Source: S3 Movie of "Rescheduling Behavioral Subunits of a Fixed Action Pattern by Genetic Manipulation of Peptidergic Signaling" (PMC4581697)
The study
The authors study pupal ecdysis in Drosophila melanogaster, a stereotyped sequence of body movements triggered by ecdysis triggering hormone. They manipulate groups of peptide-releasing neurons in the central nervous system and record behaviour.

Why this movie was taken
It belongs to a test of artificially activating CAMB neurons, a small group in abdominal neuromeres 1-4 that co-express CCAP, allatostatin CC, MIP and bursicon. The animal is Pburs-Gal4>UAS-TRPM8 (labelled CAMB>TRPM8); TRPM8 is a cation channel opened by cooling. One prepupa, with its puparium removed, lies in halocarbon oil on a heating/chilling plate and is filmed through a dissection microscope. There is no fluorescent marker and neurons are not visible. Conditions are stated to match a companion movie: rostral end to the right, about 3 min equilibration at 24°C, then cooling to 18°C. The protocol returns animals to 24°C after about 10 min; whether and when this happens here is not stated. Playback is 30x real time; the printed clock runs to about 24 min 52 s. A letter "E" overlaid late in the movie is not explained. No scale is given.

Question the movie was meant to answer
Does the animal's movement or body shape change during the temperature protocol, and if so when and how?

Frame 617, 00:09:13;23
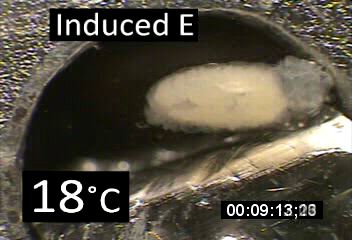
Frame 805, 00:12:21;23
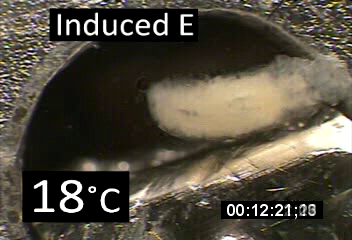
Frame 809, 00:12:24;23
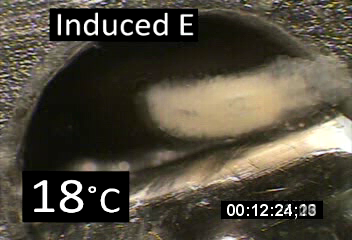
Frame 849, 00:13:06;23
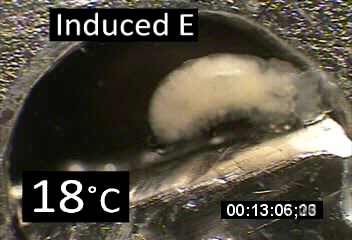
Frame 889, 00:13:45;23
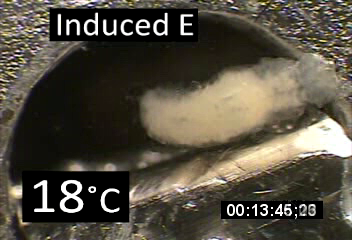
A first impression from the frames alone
Abrupt, lasting entry of pale tissue into the rostral end during the cooling-induced bout, before any labelled pre-ecdysis. Until about 11:10 the trunk meets the clear rostral end at a sharp border. During the strongest curl (about 11:13 to 11:19) pale tissue crosses that border, and it stays there to the end of the movie, through relaxed and bent postures. Head eversion is known to be driven by hemolymph pushed forward by abdominal compression, so a sudden, irreversible step is what eversion should look like. Here it precedes the 'Pre-E' label by about six minutes. If it is eversion, CAMB activation can produce the mechanical outcome of ecdysis without the preceding phase. No head outline is resolved, so eversion is an inference.

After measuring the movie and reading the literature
Cooling-triggered fly neurons pop the head out early
In one fly prepupa whose hormone-releasing neurons were switched on by cooling, pale tissue (very probably the pupal head and thorax) pushed into the clear front end within about ten seconds and stayed there, before the usual preparatory movements were labelled; the paper that made the movie already reports this kind of event as head eversion.

Two things cannot be tested here: no head outline or expelled mouthparts can be resolved, and no genotype-control movie exists. Tissue identity and cause are therefore inferred.

At pupal ecdysis a fly prepupa pushes out its head, driven by hemolymph as the abdomen swings (PMC8331185). Normally about ten minutes of pre-ecdysis come first. The first reader saw pale tissue jump into the clear front of this CAMB>TRPM8 animal well before the "Pre-E" label, and suggested eversion.

The jump is real in this one animal. The border is sharp to frame 733 and crossed at 736-745, clock 11:12-11:21. Pale area ahead of the trunk rises from 182 to 762 px. Medians are 257 px before and 770 after, with slight overlap of extremes, and reach stays at 20 px or more in 274 of 274 later frames. Background shift is zero at the step; a view shift comes only at 811. At matched bends the rise is present in 5 of 5 bins. Six other threshold pairs give the same change point, though separation falls to AUC 0.896 with the strictest cut-off. The bend at the step is the largest so far, not of the whole movie.

The CCAP>TRPM8 animal shows the same event at 06:51-06:57, before its Pre-E label, and its legend names head eversion. That is 2 of 2 animals, one per driver. A colour measure in that movie is posture-dependent and does not prove permanence, so the comparison is visual.

The paper already reports it: no pre-ecdysis in the induced bout, eversion at 13.8 ± 8.4 min, and sufficiency for swinging and head eversion. Figure 6B plots this for ten animals, with an SD bar beginning inside the induced bout. This animal, at 8.3 min after cooling began, lies within it but on the early side: the mean falls in pre-ecdysis, and the S3 legend speaks of delay. Figure 7 adds non-CAMB CCAP input for vigorous swings leading to eversion. Control rows show no induced bout. The later complete sequence in an everted animal is also described.

Independent work agrees: warming-activated ETHRA/CCAP neurons end pre-ecdysis and start the swinging phase (PMC5720592).

Verdict: observation confirmed, eversion reading supported (about 93%), already in the source paper. Only one animal's timing is left, and it is ordinary for eversion.

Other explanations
Identity rivals. 1) Roll, refocus or camera shift: background shift 0 px at the step, sharpness steady, step present in 5 of 5 bend bins; true body roll is not measured directly. 3%. 2) Fat body or gut pushed forward without eversion: should flow back, but reach stays >=20 px in 274 of 274 frames; tissue identity unresolved. 4%.
Cause rivals. 3) Cold alone: Fig 6B controls (Pburs-Gal4/+ n=8, UAS-TrpM8/+ n=8) have no induced-ecdysis bar and mean eversion at about 32 and 27 min (read off plot); no control movie. 2%. 4) Natural sequence already under way with pre-ecdysis missed: control pre-ecdysis onset varies widely (SD bars start near 6 min), but a labelled Pre-E then E bout follows the step, and text reports no pre-ecdysis in the induced bout. 5%.

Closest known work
Nearest: the source, PMC4581697 (opened): same genotype, protocol and claim; only this animal's eversion time and abruptness are unstated. Nearest independent: PMC5720592 (opened, passages): dTrpA1 activation of ETHRA/CCAP neurons, which include the bursicon subset, ends Phase I and starts Phase II, even with a 1-min pulse; there activation follows Phase I onset and uses warming, here it precedes Pre-E and uses cooling of Pburs neurons. PMC8331185 (opened, passages): Swing pushes hemolymph forward and everts the head; no cold activation. PMC2942807 (opened, passages): bursicon-neuron release around pupal ecdysis, eversion failure when CCAP neurons are ablated or silenced. PMC5158135, PMC8716061: listings only, not opened. Left as new: nothing beyond a single-animal timing.

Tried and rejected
Camera shift at the step (0 px), refocus and bend posture as causes. First registration script returned nothing; redone in a check. Pre-step spikes at 622 and 631 are segmentation slips. Stricter colour cut-offs weaken separation to AUC 0.896 at worst, same change point. S2 colour measure is less clean: front 238 -> 254 px at frames 502-511, returning as low as about 227 px in later bends, translucent area 2133 -> 1669 px median and posture-dependent, so it does not by itself show permanence; the S2 call rests on images. Searches found no independent cold-activation report; absence is limited to open papers' titles and abstracts.

